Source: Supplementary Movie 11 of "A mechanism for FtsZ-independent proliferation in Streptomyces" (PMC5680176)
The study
Streptomyces are bacteria that grow as branching filaments (hyphae) by extension at the tips. The authors compare wild-type Streptomyces venezuelae with a mutant lacking the division gene ftsZ, and ask how the filaments are divided into compartments. Besides conventional cross-walls, other groups had reported internal membrane structures called cross-membranes.

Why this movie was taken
It is the fourth wild-type example in a set of membrane-stained time-lapses. Wild-type spores were loaded into a home-made agarose microfluidic device and grown in GYM medium containing 0.5 µg/ml FM4-64, a fluorescent membrane dye. The single greyscale panel shows the FM4-64 channel only; brighter means more membrane staining. In this type of device, narrow agarose channels (about 1 µm wide, not visible in fluorescence) partly confine the hyphae, but branches can escape between agar and glass. Images were taken every 15 min; the movie has 73 frames. No clock or scale bar is visible in the frames checked.

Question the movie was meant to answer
What membrane structures can be seen inside wild-type hyphae over time, where are they, and in what state are the hyphae that contain them?

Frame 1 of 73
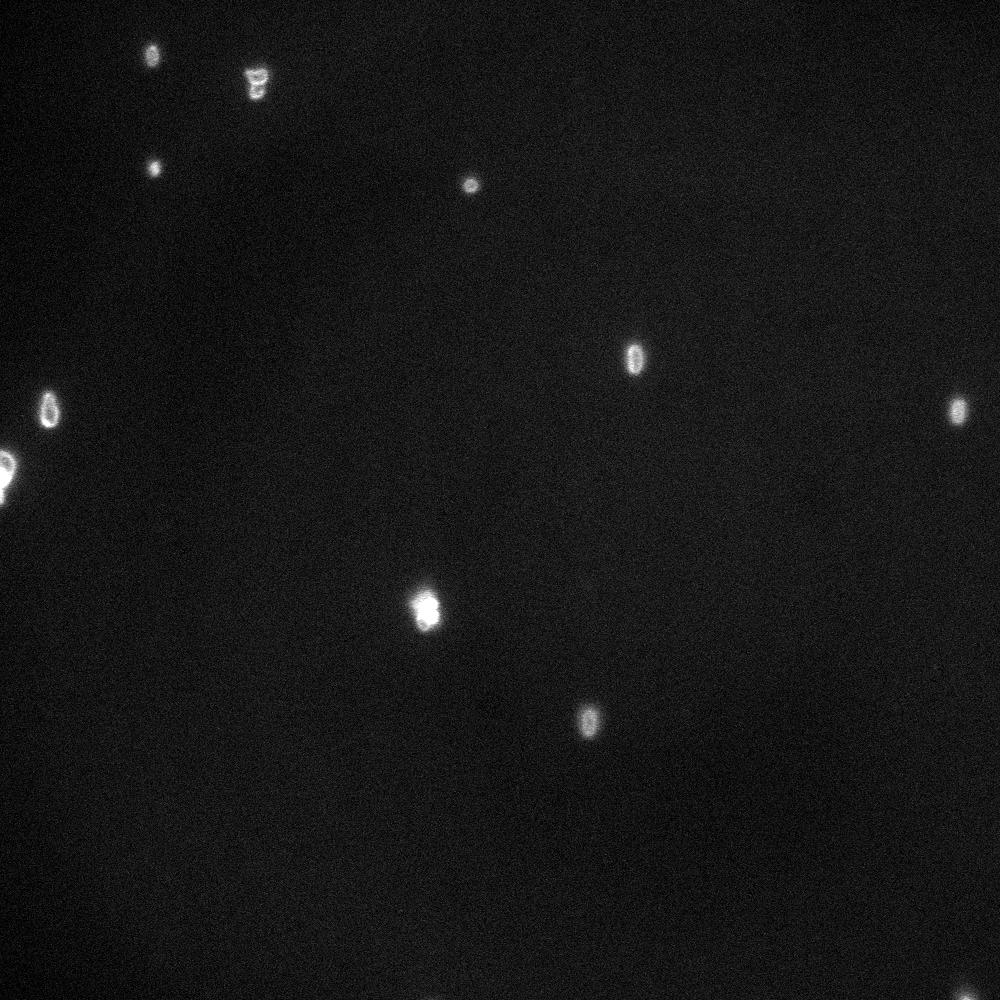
These are Streptomyces venezuelae spores at the start of outgrowth, each a single membrane-bounded compartment. From other work, a spore rehydrates, swells and sends out one or more germ tubes. DivIVA-centred complexes at the tips then direct wall synthesis there, so the hypha lengthens only at its ends and branches by setting up new tips along its sides. Vegetative hyphae rarely separate into cells. FtsZ instead builds widely spaced cross-walls, leaving long compartments that share many chromosomes, and cross-membranes have been reported to partition hyphae as well. FM4-64 inserts into lipid bilayers, so it should reveal both, but a membrane dye alone cannot tell whether a stained band also contains wall.

At present there are no hyphae, so no internal partitions to assess. Most spores are isolated short ovals with FM4-64 outlining the periphery around a dimmer interior, as expected for an enveloping plasma membrane. The longer, tapered one near the left edge may already be swelling or beginning to germinate, but one frame cannot establish that. Small groups, including a very bright clump, are probably spores that stayed together; the clump is too saturated to resolve its internal membranes, and its strong staining could also reflect dead or permeable spores. Many long axes run parallel, probably because the channels align them.

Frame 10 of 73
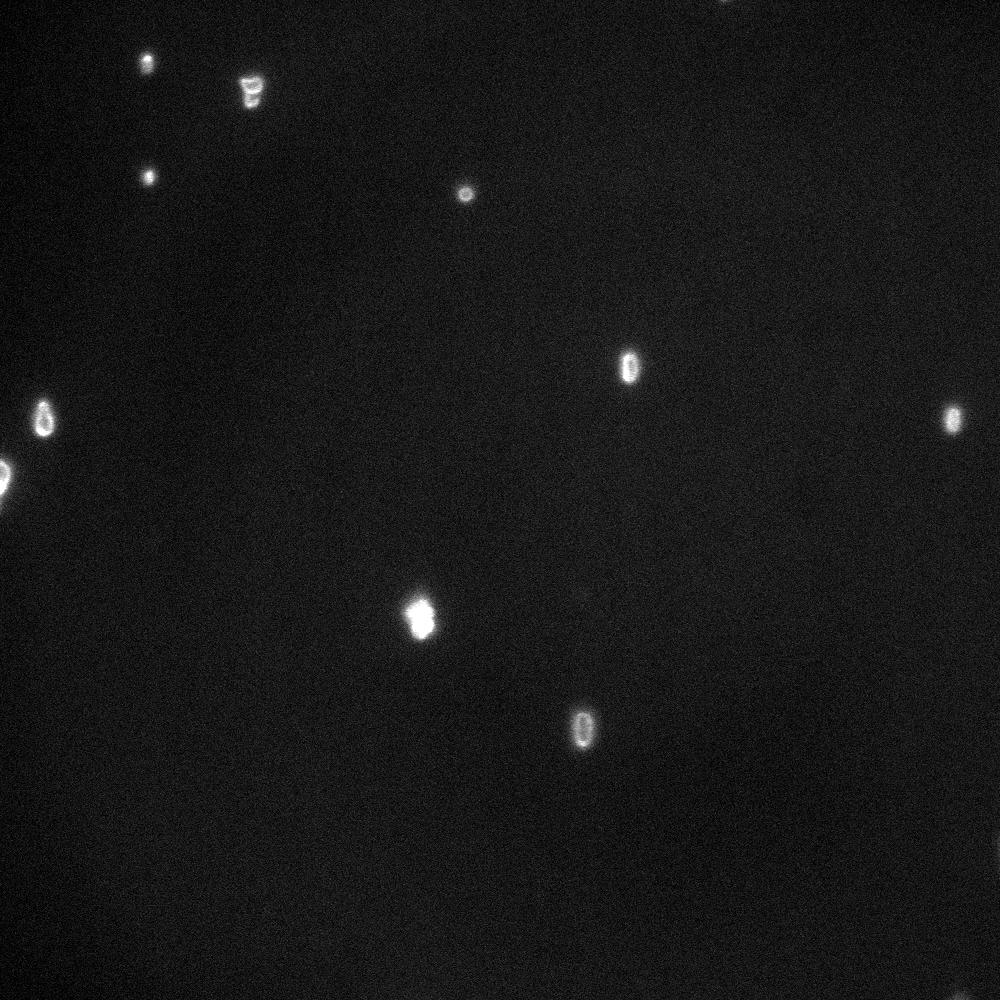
Over these 2 h 15 min the spores remain in the lag before outgrowth, but one is already swelling. None has put out a germ tube, so no tip is yet extending and there is still no hypha to partition. In other work, this lag is when spores rehydrate, resume metabolism and loosen their wall before a polar growth site is set up, but FM4-64 cannot show how far those steps have gone. The lower isolated spore has lengthened by about a fifth, while heavily stained neighbours changed by only a few per cent, so it has probably begun to swell rather than just come into better focus.

The tapered cell on the left keeps its length, which weakens my earlier suggestion that it was germinating; it may be a dormant or non-viable cell, or a slow starter. The clump stains still more heavily and one upper spore now has a bright spot near one pole, probably from dye accumulation, though membrane damage is possible. The shared displacement of all the spores is drift, not motility.

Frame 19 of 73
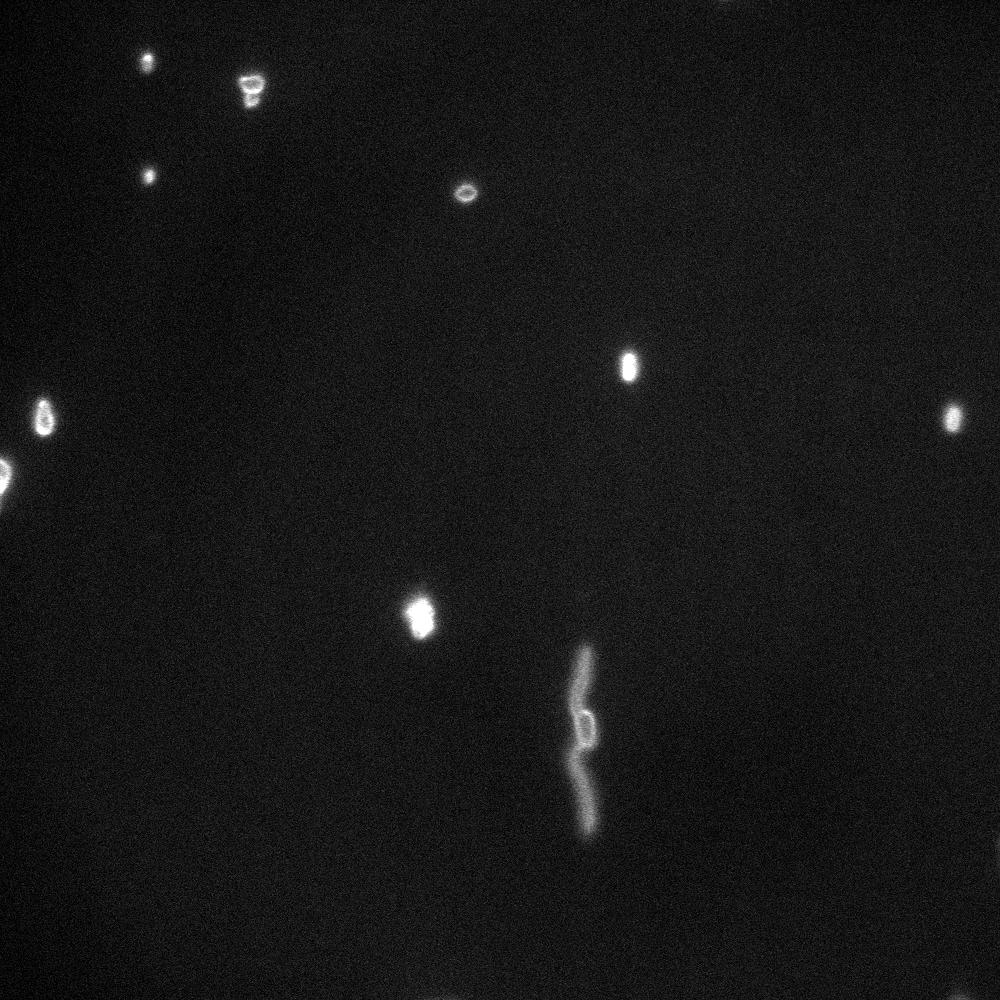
The lower isolated spore has germinated: it has set up two polar growth sites and is now a young hypha extending both ways. Germ tubes emerge near its two ends about 3 h into the movie, the lower one slightly ahead, and the pair lengthens faster as it grows, probably because more cytoplasm is feeding the same two tips. The spore body stays about the same size, which fits growth at the tips after the swelling ended.

FM4-64 shows no distinct transverse membrane in either tube, though the tubes are out of focus, so a faint one could be missed. The spore's outline looks closed where the tubes join, but overlap could produce that, so a partition there is unproven.

The isolated spore above it has filled with stain without growing, suggesting a permeable, perhaps dying cell. The small round spore has become oval, through swelling, early germination or tilting.

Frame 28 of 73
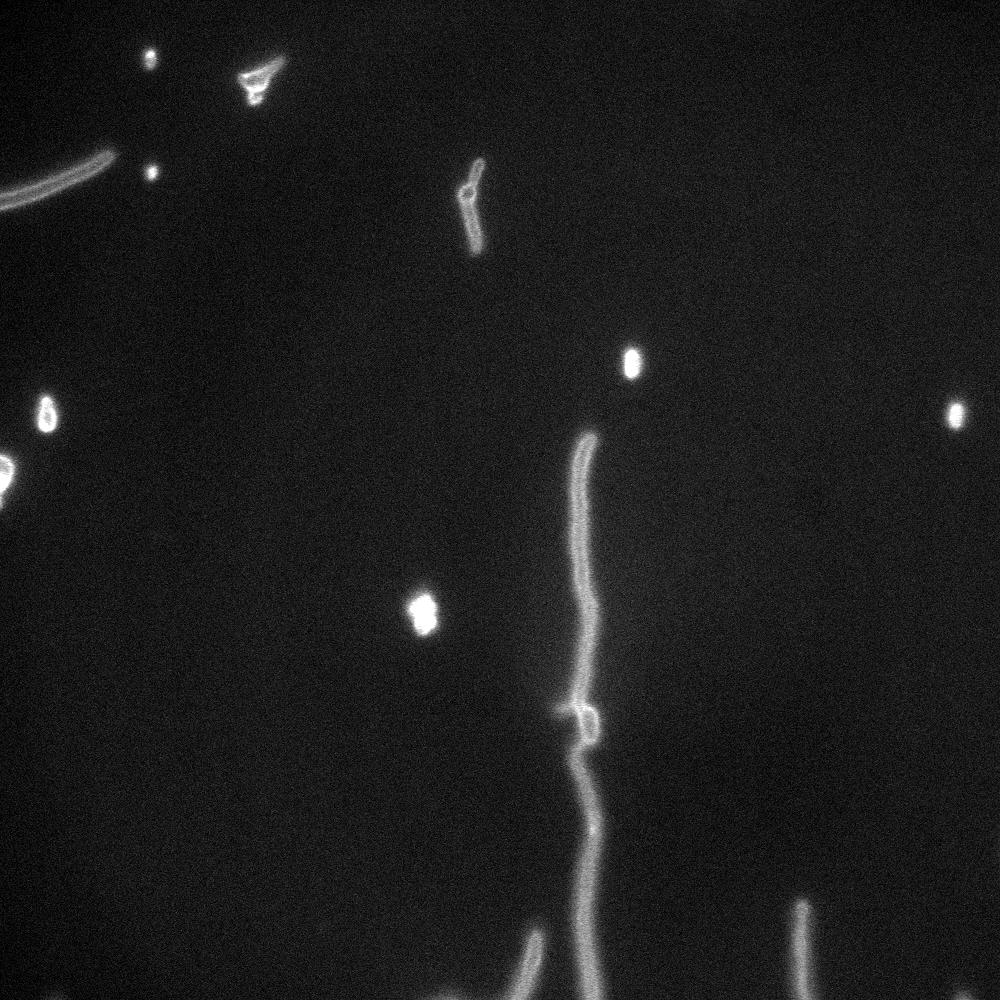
The germinated spore has become a long hypha after speeding up at both ends: the upper tip's advance per frame more than doubles within the first 90 min of this interval, then holds steady for the last 45 min. This fits a growing cytoplasm supplying just two tips until each nears a limit of its own. A third growth site has just appeared as a short projection where the spore meets its upper tube, either a branch or a late germ tube.

In the lower tube, FM4-64 marks a bright spot that shifts progressively away from the spore over about 45 min. Older hyphal wall should stay put during tip growth, so this is probably a mobile membrane body, or successive foci, rather than a fixed cross-wall. No stained band clearly spans either tube.

The small spore was indeed germinating, sending out its lower tube first and an opposite one later; a spore in the upper group has followed, and hyphae from outside have grown in. The heavily stained cells remain inert, supporting loss of viability.

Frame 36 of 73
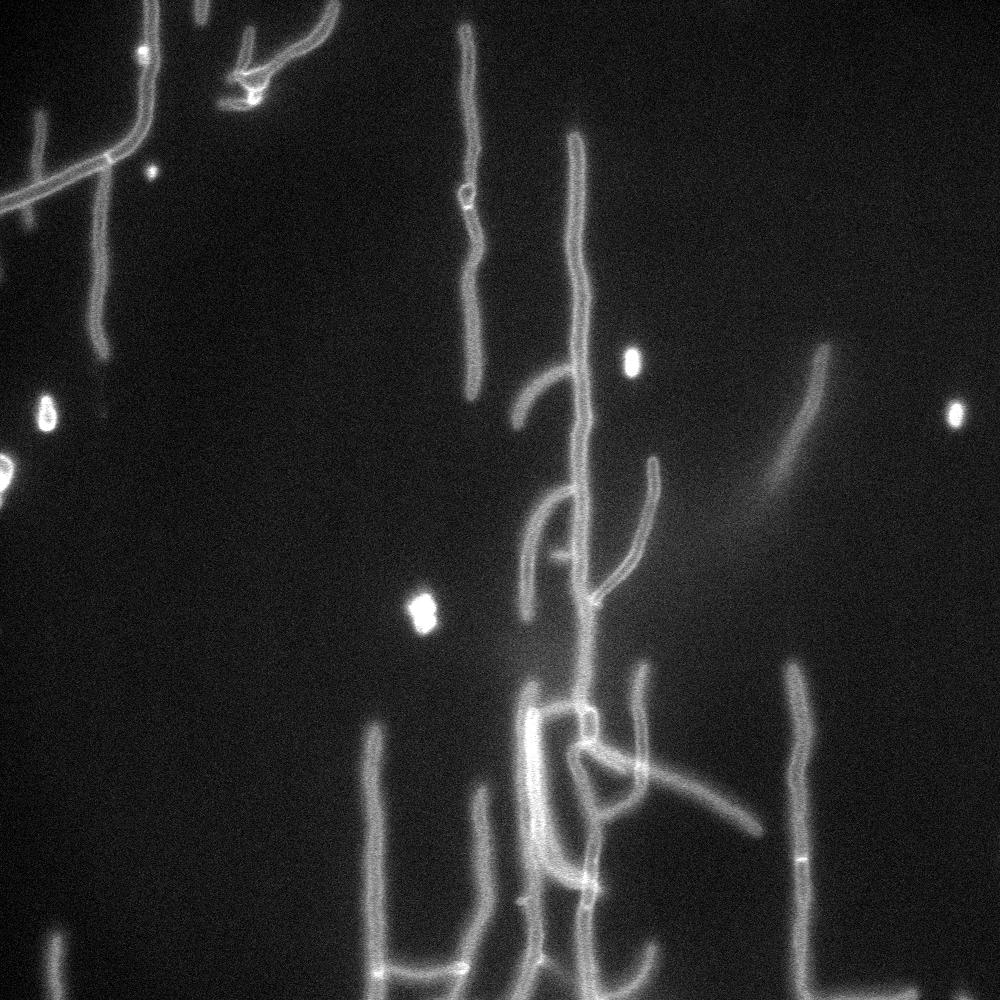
The mycelium has switched from lengthening at a few tips to multiplying them. The third growth site became a long branch, and the main hypha branched in sequence behind its advancing upper tip, with a later branch filling a gap between older ones. Small FM4-64 spots or bulges precede at least two branches, perhaps where DivIVA was assembling new growth sites. The upper tip still speeds up, by about two-fifths, so the new branches have not starved it.

Partitioning is now visible. The first clear band crosses the curved hypha near the upper left spores, beside a branch base, at 8 h 15 min. In the right-hand hypha another appears faintly, then brightens at the same place within 15 min, far behind a tip that keeps extending, and the small spore has one at its lower tube. These could be cross-walls or cross-membranes; stain alone cannot decide, but the compartments around them look intact and growing.

At the left margin a hypha that had just grown in stops within one 15-min step, draws back by about one hyphal width and briefly shows a bright focus near its tip. It does not regrow, so it was probably injured. The intense streak beside the germinated spore is probably stacked hyphae, not membrane accumulation.

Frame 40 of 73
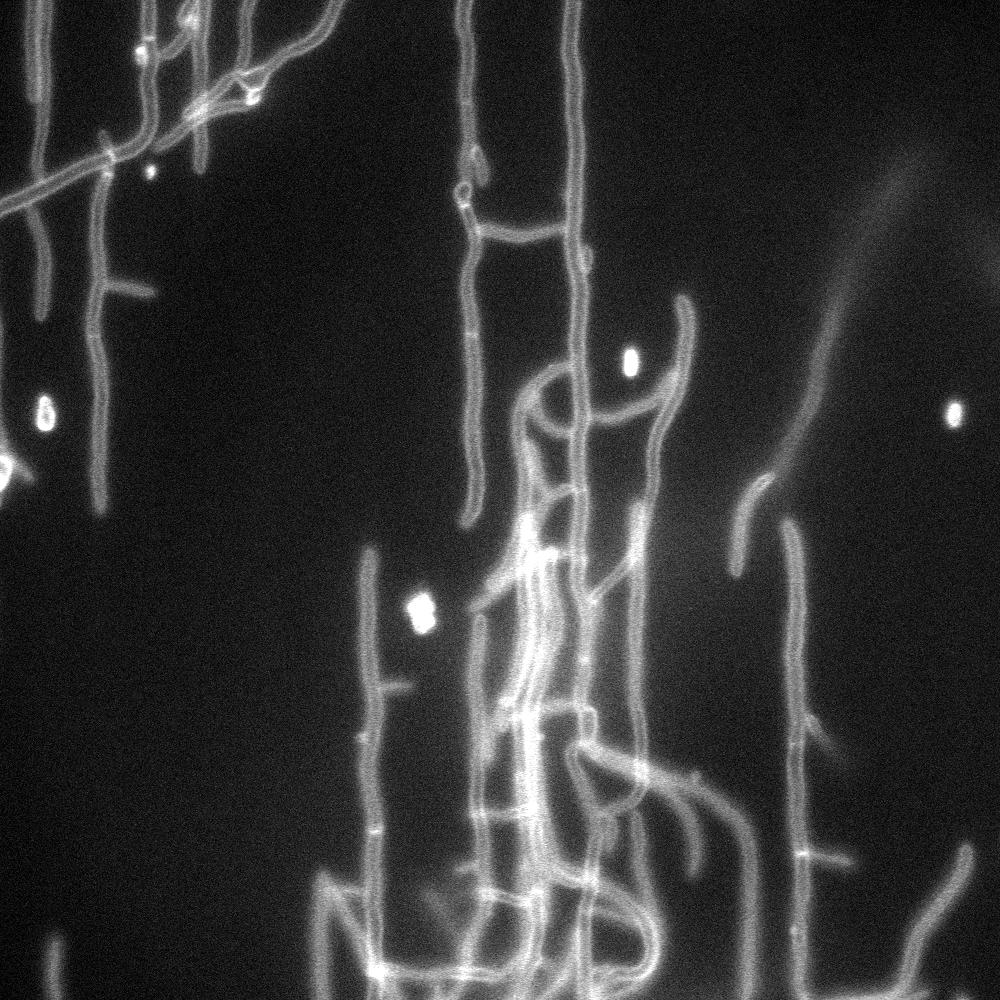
The mycelium is filling space from more and more tips while putting partitions in hyphae that are still growing. The band in the right-hand hypha has stayed within about a third of a hyphal width for an hour, so it is a stable structure in old wall, as expected of a cross-wall, though FM4-64 alone cannot exclude a lasting cross-membrane. A branch emerged right beside it and its parent tip kept advancing steadily, so partitioning has not stopped growth there.

In the lower left hypha, which runs past the bright spore clump, a new band formed within 15 min, far behind the tip, and persisted. A compact bright spot also appeared in the main hypha above the germinated spore, and fainter bands now cross the small spore's lower tube and the hypha descending at upper left. All these hyphae look intact.

Side branches arose well behind the tips, probably where DivIVA seeded new growth sites. Some reach neighbouring hyphae, but contact does not show fusion. The bright streak now resolves into parallel hyphae, confirming stacking.

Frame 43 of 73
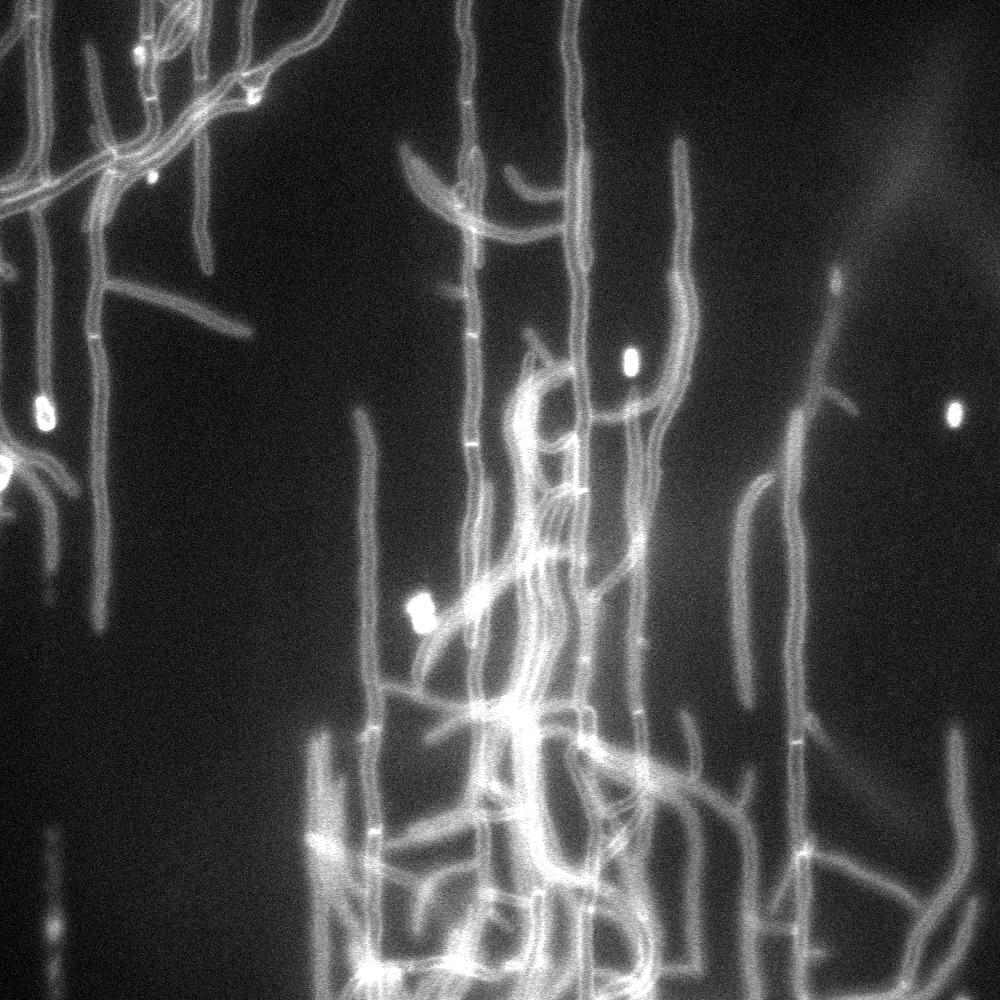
The mycelium is partitioning older hyphae while their tips keep extending at nearly full speed. In the small spore's hypha, just left of the main one, a faint band has strengthened and a second has appeared abruptly within the last 15 min; the lower left hypha beside the spore clump has likewise gained a second band, near a small lateral bulge. These pairs, and the two in the right-hand hypha, lie about six hyphal widths apart, which suggests spacing control, perhaps through FtsZ placement. Their nearly fixed positions over this interval favour cross-walls, but FM4-64 cannot prove wall is present. The banded hyphae keep intact outlines, and their branches lengthen, so division is not a response to arrest or death.

At the lower left margin, the hypha that had already stopped and drawn back has probably lysed. Its tip had not advanced since, then its continuous outline broke within one interval into patches and a bright spot, with material scattered well beyond the former tip. That fits membrane debris spilling along the channel, although a focus change could contribute. No partition was visible there beforehand.

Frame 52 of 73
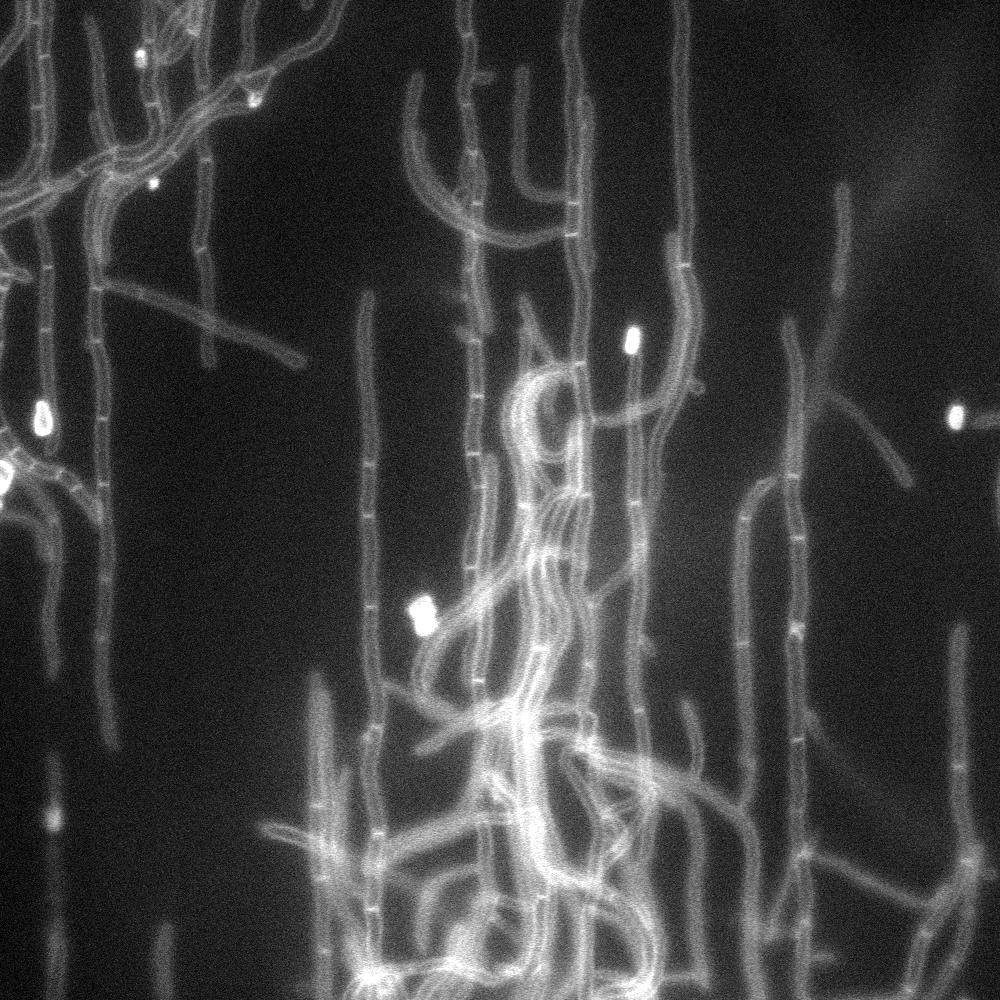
The mycelium has shifted abruptly from extension to compartmentalisation. Right after the last note, three leading tips growing in opposite directions all halve their advance within about 30 min, and by now each moves at roughly a tenth of its earlier pace. Such shared timing points to a common cause such as nutrient depletion, imaging stress or crowding, rather than each hypha's own partitions cutting off its tip; nothing here reports which.

Persistent bands multiply in intact hyphae meanwhile. The hypha beside the spore clump goes from two bands to six, and the upper left hypha from one to six. In the small spore's hypha, a new band arose midway between the two older ones and stayed, halving their gap to about three hyphal widths, so older compartments are subdivided again. Persistence favours cross-walls, probably FtsZ-built, but the spacing in these hyphae is too wide and uneven for sporulation. The right-hand hypha also acquired an irregular, lasting FM4-64 patch, perhaps a complex membrane assembly or aberrant septum, without lysing.

A hypha reaches the heavily stained spore above the germinated one at about 10 h 45 min, tilts it and shoves it more than one hyphal width along, so even slowing tips exert force. At the left margin, the lysed hypha's bright remnant shifted once, then stayed put, supporting debris.

